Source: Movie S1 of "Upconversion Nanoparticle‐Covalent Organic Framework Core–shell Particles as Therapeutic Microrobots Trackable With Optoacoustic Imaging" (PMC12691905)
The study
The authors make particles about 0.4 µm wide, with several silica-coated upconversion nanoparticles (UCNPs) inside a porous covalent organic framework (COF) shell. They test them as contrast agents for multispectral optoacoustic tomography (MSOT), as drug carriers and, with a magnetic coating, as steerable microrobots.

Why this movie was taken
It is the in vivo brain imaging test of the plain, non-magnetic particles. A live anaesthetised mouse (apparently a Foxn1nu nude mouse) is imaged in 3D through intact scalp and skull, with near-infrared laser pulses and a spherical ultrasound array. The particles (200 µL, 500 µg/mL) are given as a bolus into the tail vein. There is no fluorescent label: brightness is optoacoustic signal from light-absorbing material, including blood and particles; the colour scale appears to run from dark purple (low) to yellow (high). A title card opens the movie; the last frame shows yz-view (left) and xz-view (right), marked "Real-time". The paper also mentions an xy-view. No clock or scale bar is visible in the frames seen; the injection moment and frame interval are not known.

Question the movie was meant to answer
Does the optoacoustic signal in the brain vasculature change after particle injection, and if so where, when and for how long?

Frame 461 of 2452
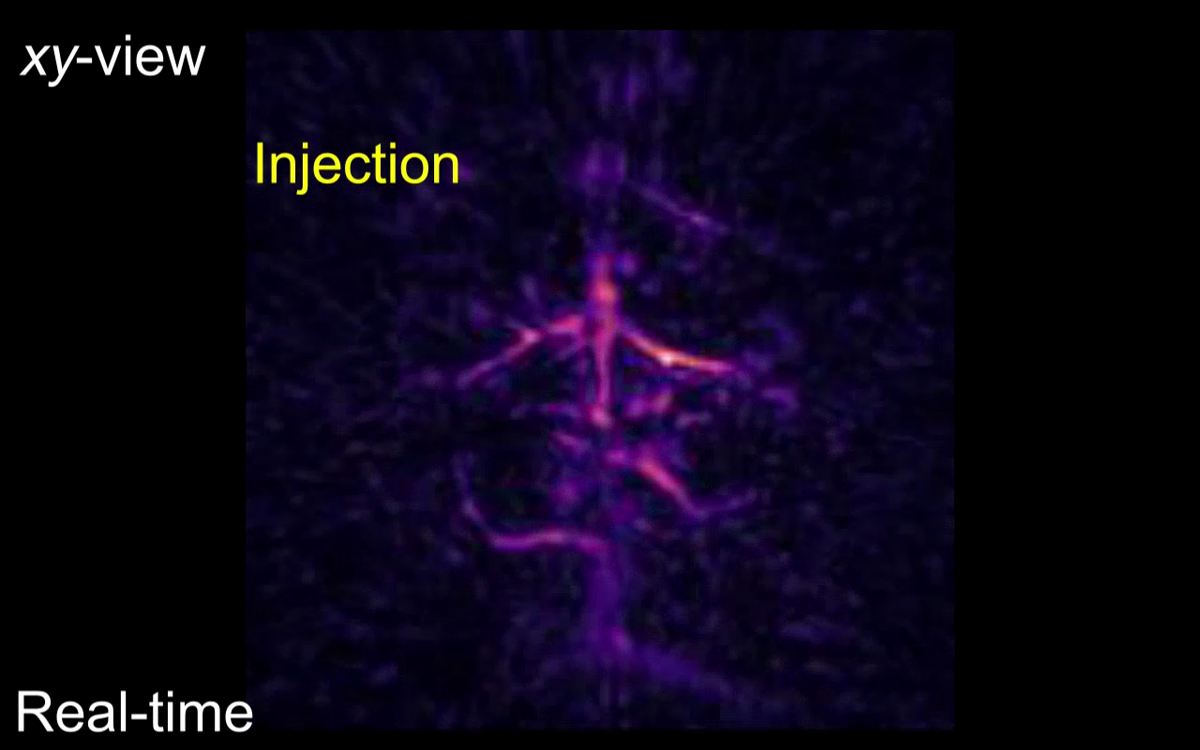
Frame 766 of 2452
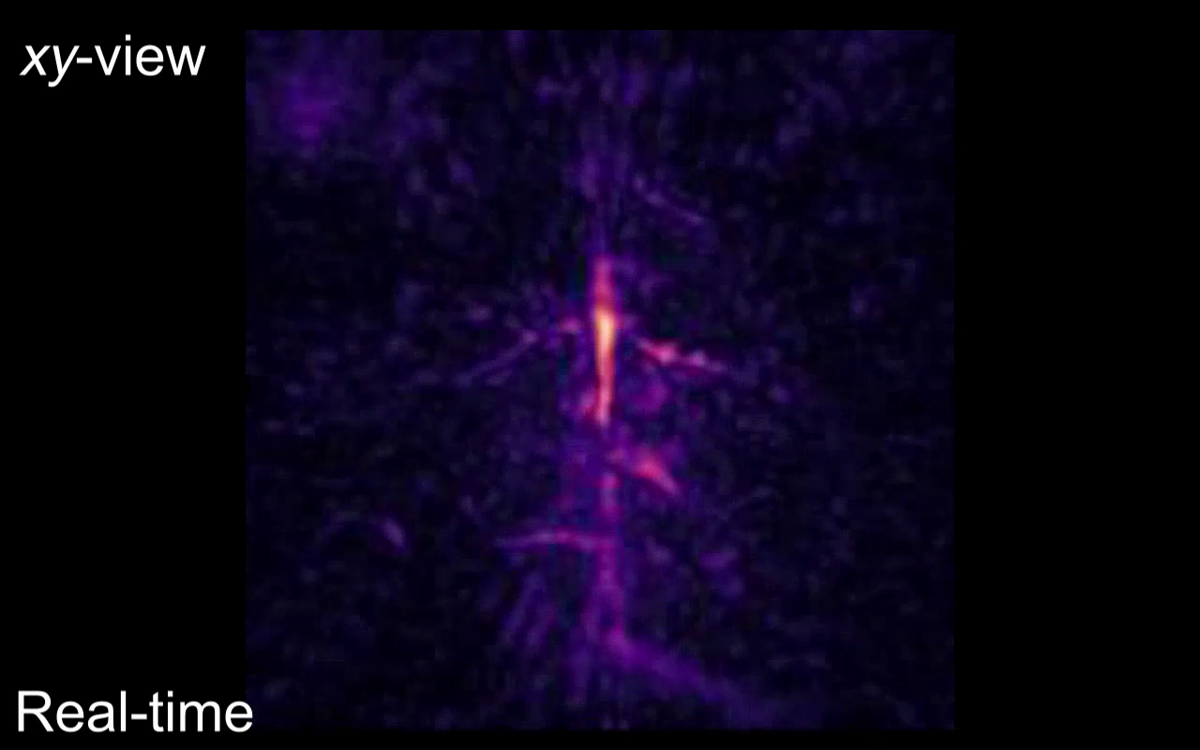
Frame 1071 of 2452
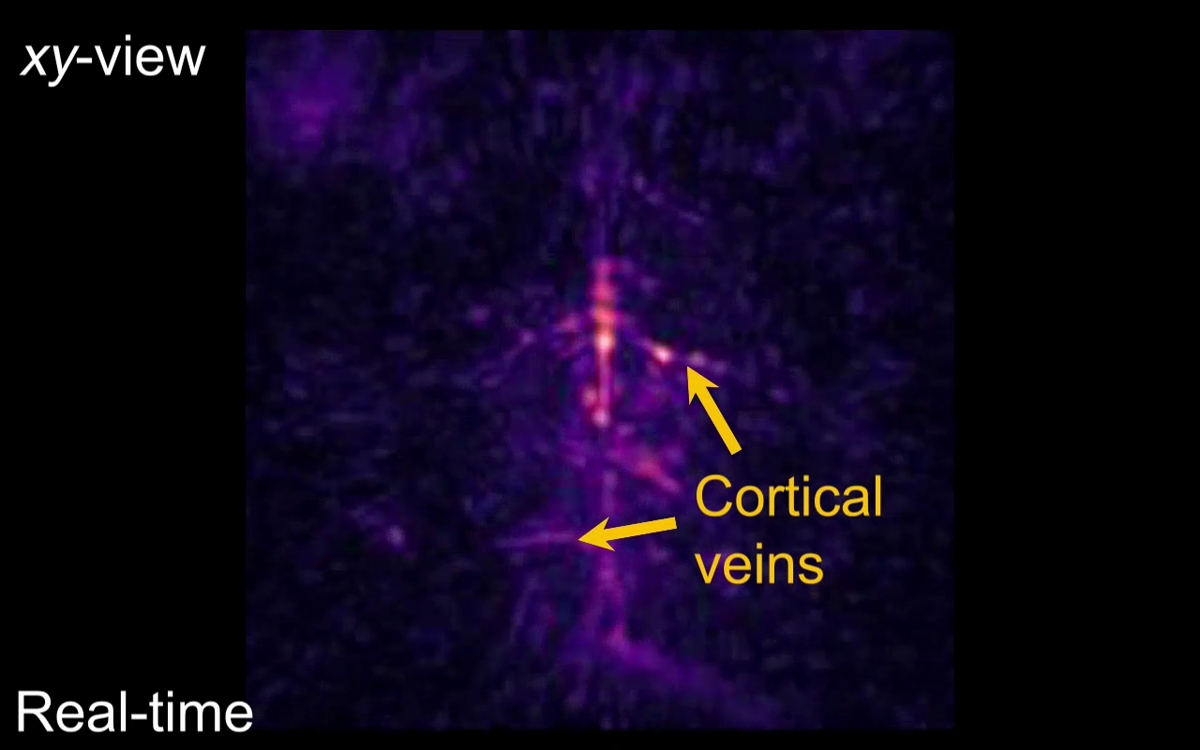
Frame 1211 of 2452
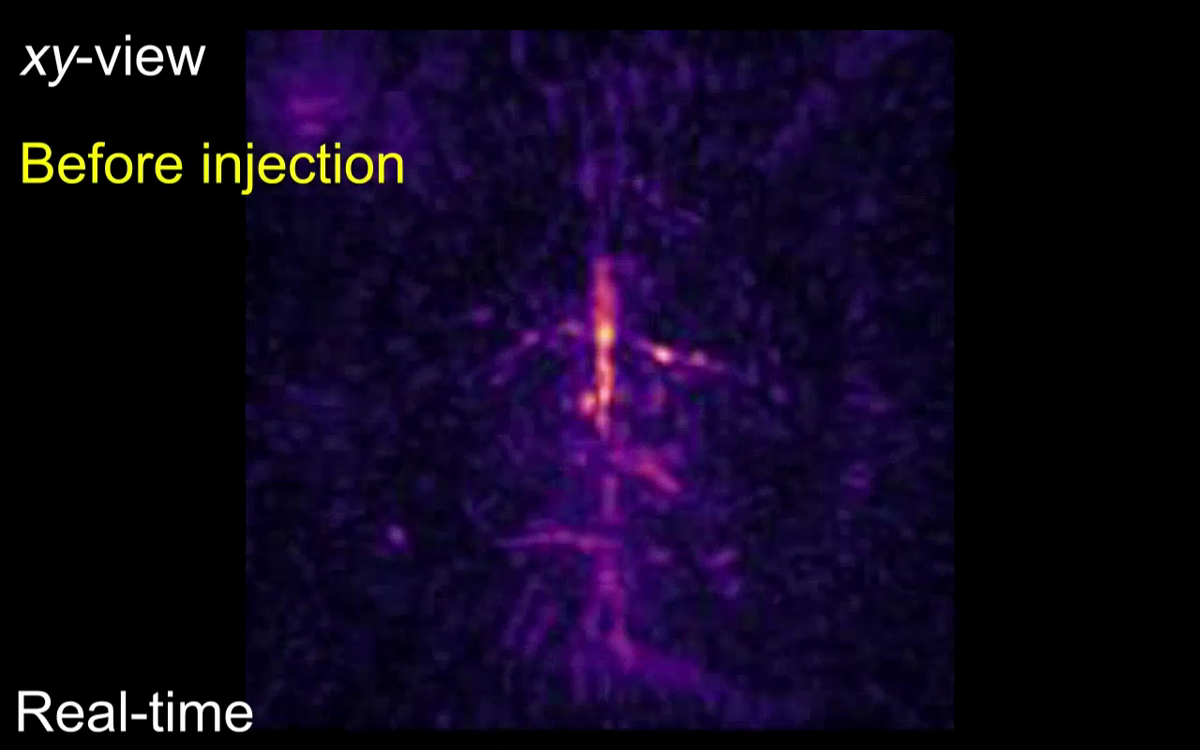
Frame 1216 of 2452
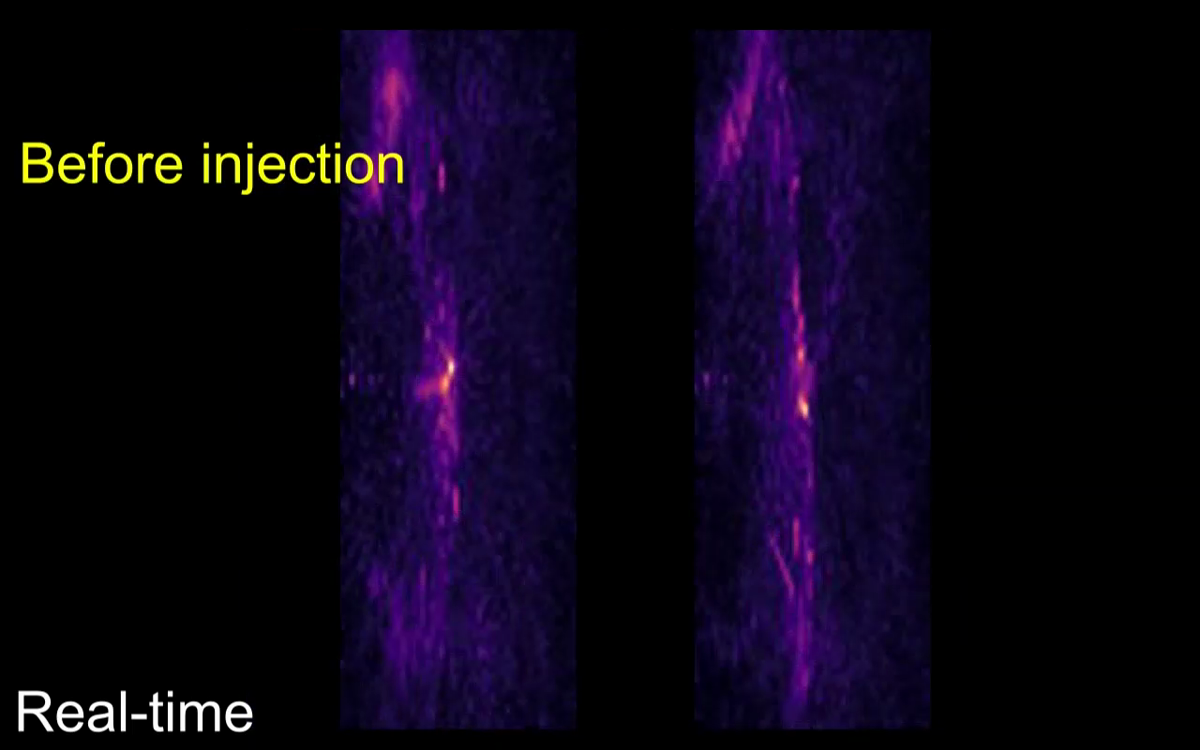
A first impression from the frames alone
Contrast gain is concentrated in the anterior sinus, with no matching wave in the downstream posterior sinus. Before injection, the anterior and posterior midline differ only moderately (161-381). At 555-766 the anterior stretch dominates, the posterior midline stays faint, and no later frame shows a comparable posterior peak. From about 624 the strongest point even lies near the anterior vein junction. Blood in this sinus is known to run backward toward the confluence, so absorber collected anteriorly should pass through the posterior part. A fixed loss from skull, depth or detector sensitivity would lower the posterior signal equally before and after, so by eye it does not explain the changed ratio. The posterior baseline signal may come partly from static or extracranial absorbers, unenhanced tributaries may dilute the stream, blood may leave by another route, or light delivery may have changed along the head.

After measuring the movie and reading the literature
Display scaling makes rear brain sinus look unenhanced
After injection the rear part of a mouse brain's main draining vein looks unenhanced partly because every movie frame is rescaled to its own brightest point; the rear truly gains less than the front relative to before, but the movie cannot show whether a wave of particles is missing there.

First, what cannot be tested: the movie gives colour-scaled projections, not raw signal. True gain, transit delay and the identity of the posterior line need unscaled volumes and a venogram. This is one injection in one mouse; neither other movie gives a clean repeat.

The superior sagittal sinus drains backward (established knowledge; my searches returned no paper on it). If only its front brightened, a downstream wave would be missing. The brightness ratio of front to far-posterior midline does rise, 1.33 to 3.65, then 2.30 late. Being a ratio within frames, this is real in the movie, and clipping makes it an underestimate at peak.

Two parts of the finding fail. Gain is not confined to the front: the midline at y 480-515, just behind the bright stretch, gains about as much. And faintness after injection is not evidence of no gain, because each frame is stretched to its own maximum: before injection the maximum varies 0.1% while regions rise and fall together by about 11%. When the sinus brightens, other things are drawn darker. At peak, 96 of 104 off-midline patches fall further than the posterior line, and 94 of 104 further than the branch behind it. Relative to most surroundings, the posterior line therefore gained.

How much is uncertain, and several measurements speak against a simple sinus wave. Posterior gain is 3.0-3.8x against the eye region, 2.7x against front patches, 2.2x against all patches, 1.5x against lateral patches and 1.1-1.2x against noise. With front patches the posterior line rises at frame 406, before the front sinus (421-486), during the arterial phase; that early rise cannot be blood arriving along the sinus and points to reference bias or arterial signal. With lateral patches it rises at 506, after the front (486-496). I withdraw my claim of a wave in step. Front patches dim more than the rest (0.31 against 0.51), so a real light change is possible.

The smaller posterior rise is best explained, by inference, by a line that mixes sinus with unenhanced signal: it is broader (37 against 14-21 pixels) and stays broad. Tributary dilution may add. Diversion or retention of blood has no direct support.

The sagittal view shows an ordinary first pass: deep artery, cortical veins, sinus. Fig 3g shows the same bright front and faint rear; the text does not discuss it or the scaling, and no brain curve is plotted. Nearest work, PMC11740951, plots bolus curves in labelled vessels.

Verdict: a real ratio change, over-read through display scaling; a missing wave is neither shown nor fully excluded.

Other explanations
1) Later or unenhanced tributaries dilute the stream (about 30% as a contributor). For: fractional gain drops behind y about 540; lateral-referenced delay of 10-20 frames. Against: the left cortical vein joining there is enhanced (LCV/P2 0.69 -> 1.24).
2) Light delivery changed at injection so the periphery really dimmed (about 20%). For: front patches fall more (0.31) than the rest (0.51), so one global scale does not fit all patches; references disagree. Against: pre-injection co-fluctuation is plain frame scaling; dimming reverses gradually late (0.62).
3) Blood leaves by another route, or particles are held anteriorly (about 4%). For: the ratio change; lower bound of posterior gain near nil. Against: y 480-515 gains as much as the front; no diversion seen.
4) Fixed sensitivity falling toward the field edge: cannot change a ratio alone, but with static background it belongs to the main explanation; S3's central weighting fits.
5) Clipping understates, not creates, anterior gain.

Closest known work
Nearest: PMC11740951 (opened): real-time optoacoustic imaging of a CuS nanoparticle bolus in mouse brain, region curves and bolus delays between vessels, with SSS, transverse sinus and confluence labelled. Same: bolus passage. Differs: plots curves; no missing posterior gain in the passages read. Left as new here: only an unexplained regional ratio in one mouse.
PMC10275987 (opened): particle signal proportional to local light, heterogeneous fluence expected; single droplets and velocity maps, no sinus ratio.
PMC13087747 (opened): spherical array, effective field about 10 mm in phantom, several mm per position; no bolus ratio.

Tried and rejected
A downstream wave in step with the front (my first wording): withdrawn, because timing changes with the reference. Noise reference: kept as a lower bound only. Gain symmetric about field centre: only partly true. Rows y 390-420 and 630-690 ignored before injection because of arrow and text. P1 at 396-421 is mostly deep artery. Regional traces in checks failed for memory and were rerun in a check.

